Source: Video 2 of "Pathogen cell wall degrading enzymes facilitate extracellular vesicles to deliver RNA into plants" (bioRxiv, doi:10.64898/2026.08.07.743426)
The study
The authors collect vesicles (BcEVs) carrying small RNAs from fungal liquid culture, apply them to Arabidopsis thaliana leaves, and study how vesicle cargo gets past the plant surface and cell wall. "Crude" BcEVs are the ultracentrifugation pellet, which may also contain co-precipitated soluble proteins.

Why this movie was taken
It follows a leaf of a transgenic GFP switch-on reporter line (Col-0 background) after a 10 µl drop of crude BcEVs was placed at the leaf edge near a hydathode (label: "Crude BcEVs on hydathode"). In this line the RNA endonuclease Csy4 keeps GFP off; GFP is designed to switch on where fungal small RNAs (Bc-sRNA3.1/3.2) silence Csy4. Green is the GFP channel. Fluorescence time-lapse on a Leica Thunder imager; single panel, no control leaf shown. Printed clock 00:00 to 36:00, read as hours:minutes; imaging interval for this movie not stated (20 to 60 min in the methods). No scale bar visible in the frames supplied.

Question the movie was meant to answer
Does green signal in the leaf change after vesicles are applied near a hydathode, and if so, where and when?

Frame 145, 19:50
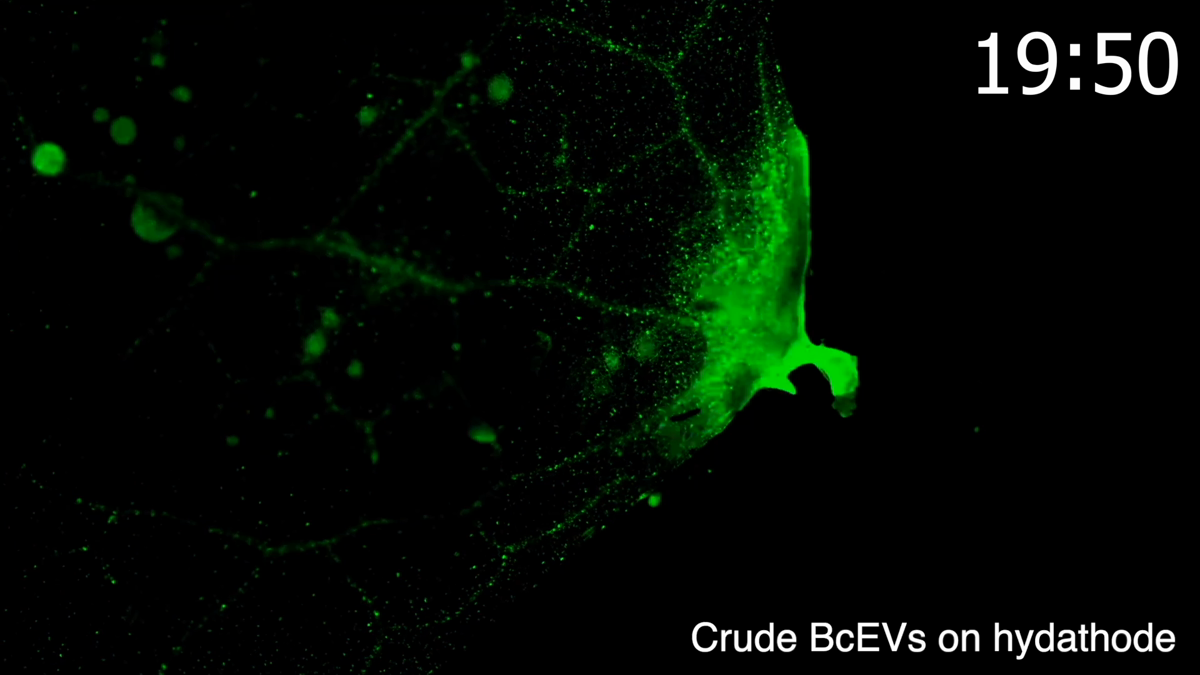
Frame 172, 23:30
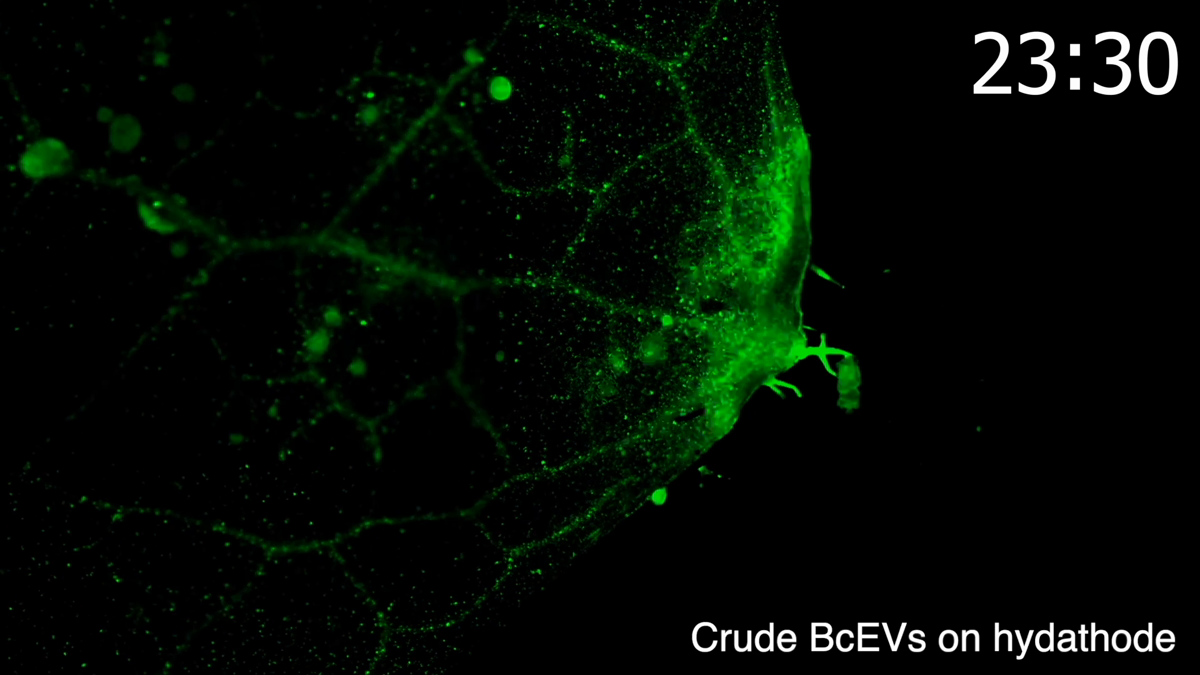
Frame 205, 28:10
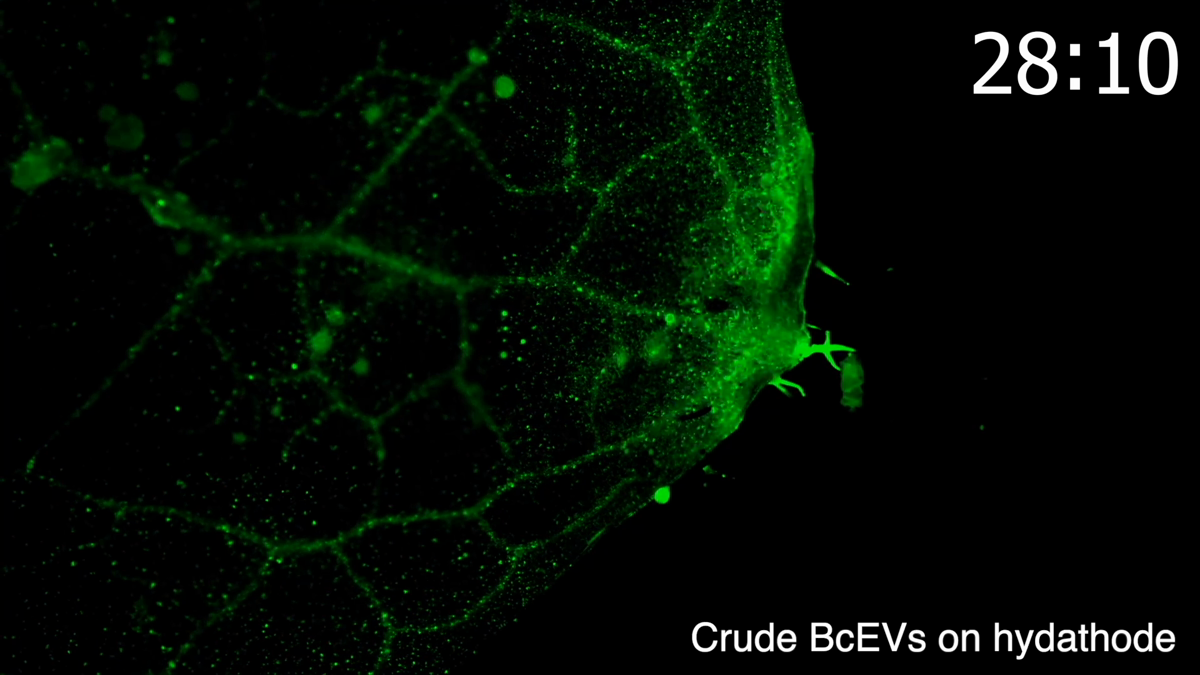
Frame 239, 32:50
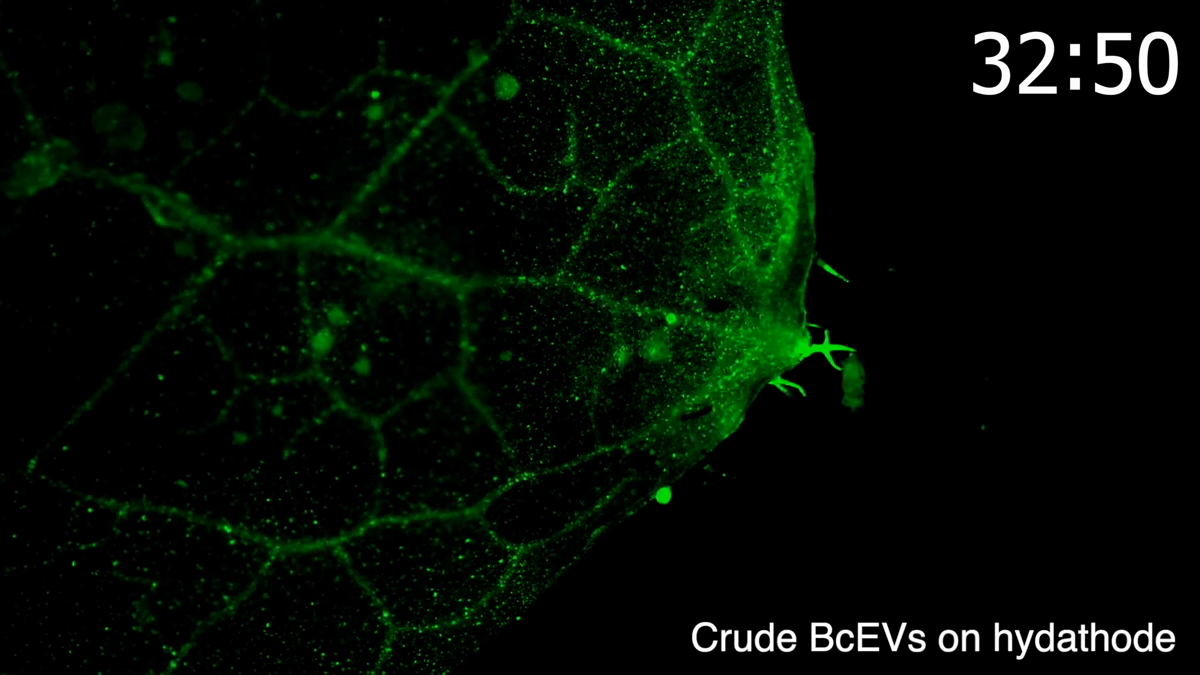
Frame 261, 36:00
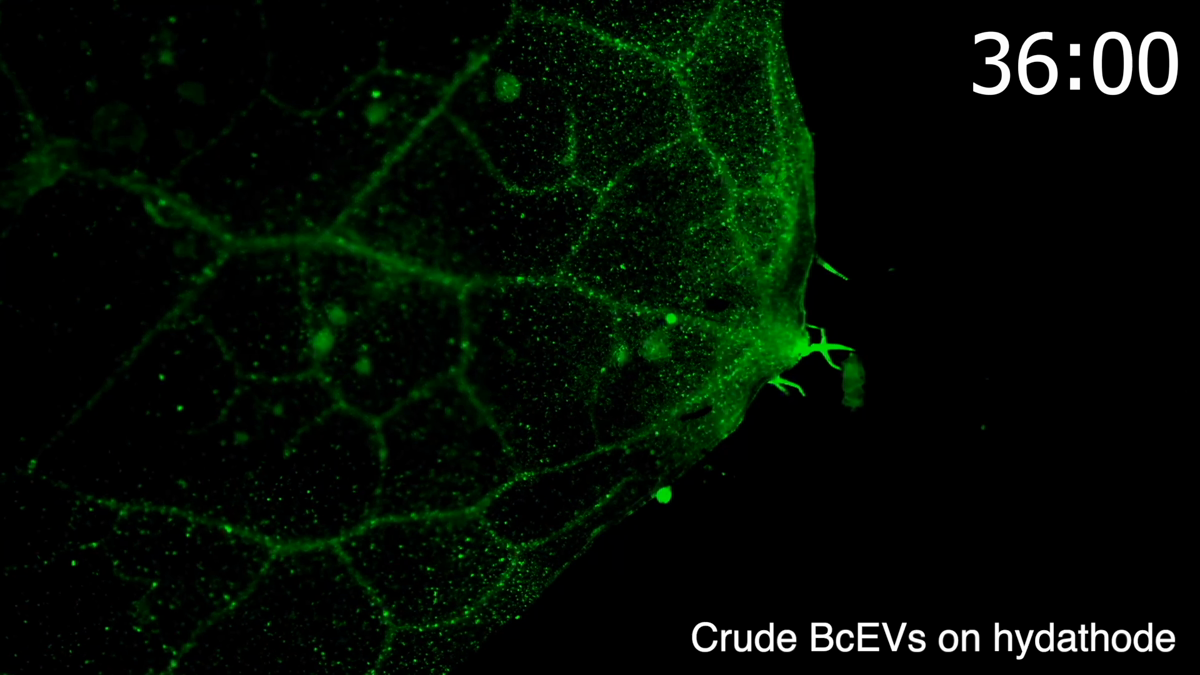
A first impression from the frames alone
A late vein network, including loops not seen at the start, emerges well inside the blade and persists. The frames show the main vein strengthening after about 21:30 and levelling off, then lesser veins and fine loops filling in to about 32:50. The polygon of fine loops below the main vein was not evident even around 05:00, when the blade looked sharp. Established knowledge: xylem ends at hydathodes, and silencing signals can move along vasculature. Inference: vascular or bundle-sheath cells may respond to cargo or a secondary signal entering at the tooth, with major veins before minor ones. Leaky expression and refocusing remain possible.

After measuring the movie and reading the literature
Faint leaf veins dim, then brighten again late
In one leaf, veins brightened from about 20 hours after a drop of fungal vesicles was placed at a leaf tooth, but nearly all of them were already faintly visible in the first hours, a spread outward from the tooth is not established, and the paper itself reports the late gain.

The tests that would decide cause cannot be run: no buffer drop at a hydathode, no wild-type leaf, no z-stack and no unclipped data are supplied. What follows describes one leaf.

Xylem ends at hydathodes, so a drop at a leaf tooth is a plausible test of vascular entry. The first reader saw a late vein network, including loops absent at the start, and suggested a signal reaching major veins before minor ones.

The late gain is there. After local registration, 17 of 17 vein segments rise between 18-20.5 h and 33-36 h, and 16 of 17 end above their 3-7 h level, median 1.8-fold in display units. Stomata-like puncta in the same windows end at 0.23 of their early level, so a change of gain does not explain it.

The loops are not new. At 3-7 h, 16 of 17 segments already exceed the brightest blank path, and the polygon below the main vein is visible with gain at 03:50-06:00. Fifteen of 17 dimmed before recovering. Because the display is clipped to black, dim veins vanish and their return resembles emergence.

Spread is not established. Early onset shows an outward trend (10% threshold, rho 0.61, p 0.009), but it weakens beyond 300 px (0.45, p 0.09) and disappears at 75% of recovery (0.16). Major veins do not precede minor ones (p 0.73). A front, or fast spread with a common delay, remains possible.

Focus is a real confounder. Puncta get blurrier across the rise in 9 of 17 windows and sharper in none. Yet veins rise in the 8 windows with little change, and the rise does not track blur (rho -0.22). Lamina beside the tooth also brightens (3 to 16 on one of three blank paths), so the gain there is not purely venous.

General leaf physiology is the other serious rival. The line has vein signal and GFP protein before treatment, and in Fig 1F the fractions described as inactive dip and partly recover by 36 h. The mean buffer curve, with whole-leaf application, does not recover. In Video S1 absolute minor-vein brightness shows no late rise, although vein contrast rises because the lamina fades; it is not a control.

The authors already report the result: Fig 1C and S10C mark the same marginal vein at 27 h, and the text infers spread along vascular bundles. This analysis adds only a caution: 'spreading' here is recovery and overshoot of veins that were already labelled. Petiole-fed RNA filled veins within a day in other work but stayed in xylem and apoplast, and siRNA fed this way failed to silence, so vein entry alone would not prove silencing.

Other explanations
1. Optical change (focus, leaf settling, loss of surface droplets). For: the leaf still moves at 19-23 h, surface discs vanish about 15-20 h, puncta blur across the rise in 9 of 17 windows, so the focal plane may have moved from the surface towards the veins; black clipping. Against: 8 of 17 windows show almost no blur change yet their veins rise, vein rise does not track blur change, integrated signal rises in 17 of 17, and veins mostly widen. Main cause about 0.2; contributor likely. A z-stack is needed and absent.

2. General response of a detached, drying leaf (leaky reporter or autofluorescence). For: broad near-simultaneous recovery; in Fig 1F mean curves for SEC-purified and non-EV fractions, described as inactive, also dip to about 24 h and partly recover by 36 h, n=3 each with wide scatter. Against: mean buffer curve does not recover by 48 h; SEC-only in Fig 4A keeps falling. About 0.3.

3. Cargo or a secondary signal travelling from the tooth, major veins first. For: tooth side first; outward trend at the 10% threshold (rho 0.61, p 0.009) and on 3 of 4 fine-binned paths. Against: trend is weaker beyond 300 px and absent at 75% recovery; no rank order. Resolvable travelling front about 0.15; fast spread with a common delay is not excluded (about 0.2).

4. Fluorescent drop material drawn into xylem. For: the drop is itself green and disappears just before the rise. Against: signal keeps rising more than 10 h after drying. About 0.15.

Rivals 1-4 overlap and do not sum to one.

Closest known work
Nearest: the source preprint (opened): same leaf and the same late vein gain, described as spread. Left as new: only that nearly all veins were visible before, dimmed and recovered, and that outward spread is not established. PMC10766185 (opened, passages): same GFP switch-on reporter; signal rises after 24 hpi in B. cinerea-infected leaves, with water and wild-type controls; fungus rather than vesicles; the vein/vascular search terms returned no vein passage. PMC6120046 (opened, passages): labelled siRNA taken up through a petiole reaches midrib, class II and III veins within 1 day, stays in xylem/apoplast, and petiole-fed siRNA failed to silence; naked RNA at a wound, so it bears on route only. PMC7297541 (opened, passages): Csy4/GUS forerunner for an oomycete. Abstracts only: PMC10359353 (Botrytis EV small RNAs enter by clathrin-mediated endocytosis), PMC3540056 and PMC12233906 (bacteria entering through hydathodes).

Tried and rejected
Whole-frame means change little (11.6-15.7) and do not test the claim. Single rigid registration was replaced by per-segment registration because the leaf deforms. My first statement that puncta sharpness hardly changes during the rise held in only 2 of 4 boxes (lower-left 0.10 -> 0.19 and near tooth 0.13 -> 0.32 changed); the per-segment test replaced it. My first statement that distant veins show no order was too strong: it depends on threshold. Statement that blank lamina is unchanged is narrowed to 2 of 3 paths. Fine-bin peak tracking is contaminated by bright surface objects. Vein and puncta time courses correlate weakly (r mostly -0.4 to 0.4, main_mid 0.78, marg_near -0.53). Literature searches for hydathode uptake of RNA or vesicles and for vein-signal artefacts in detached leaves gave no direct match. Cannot be run here: buffer drop at a hydathode, wild-type leaf, z-stack, cut vein, unclipped data.

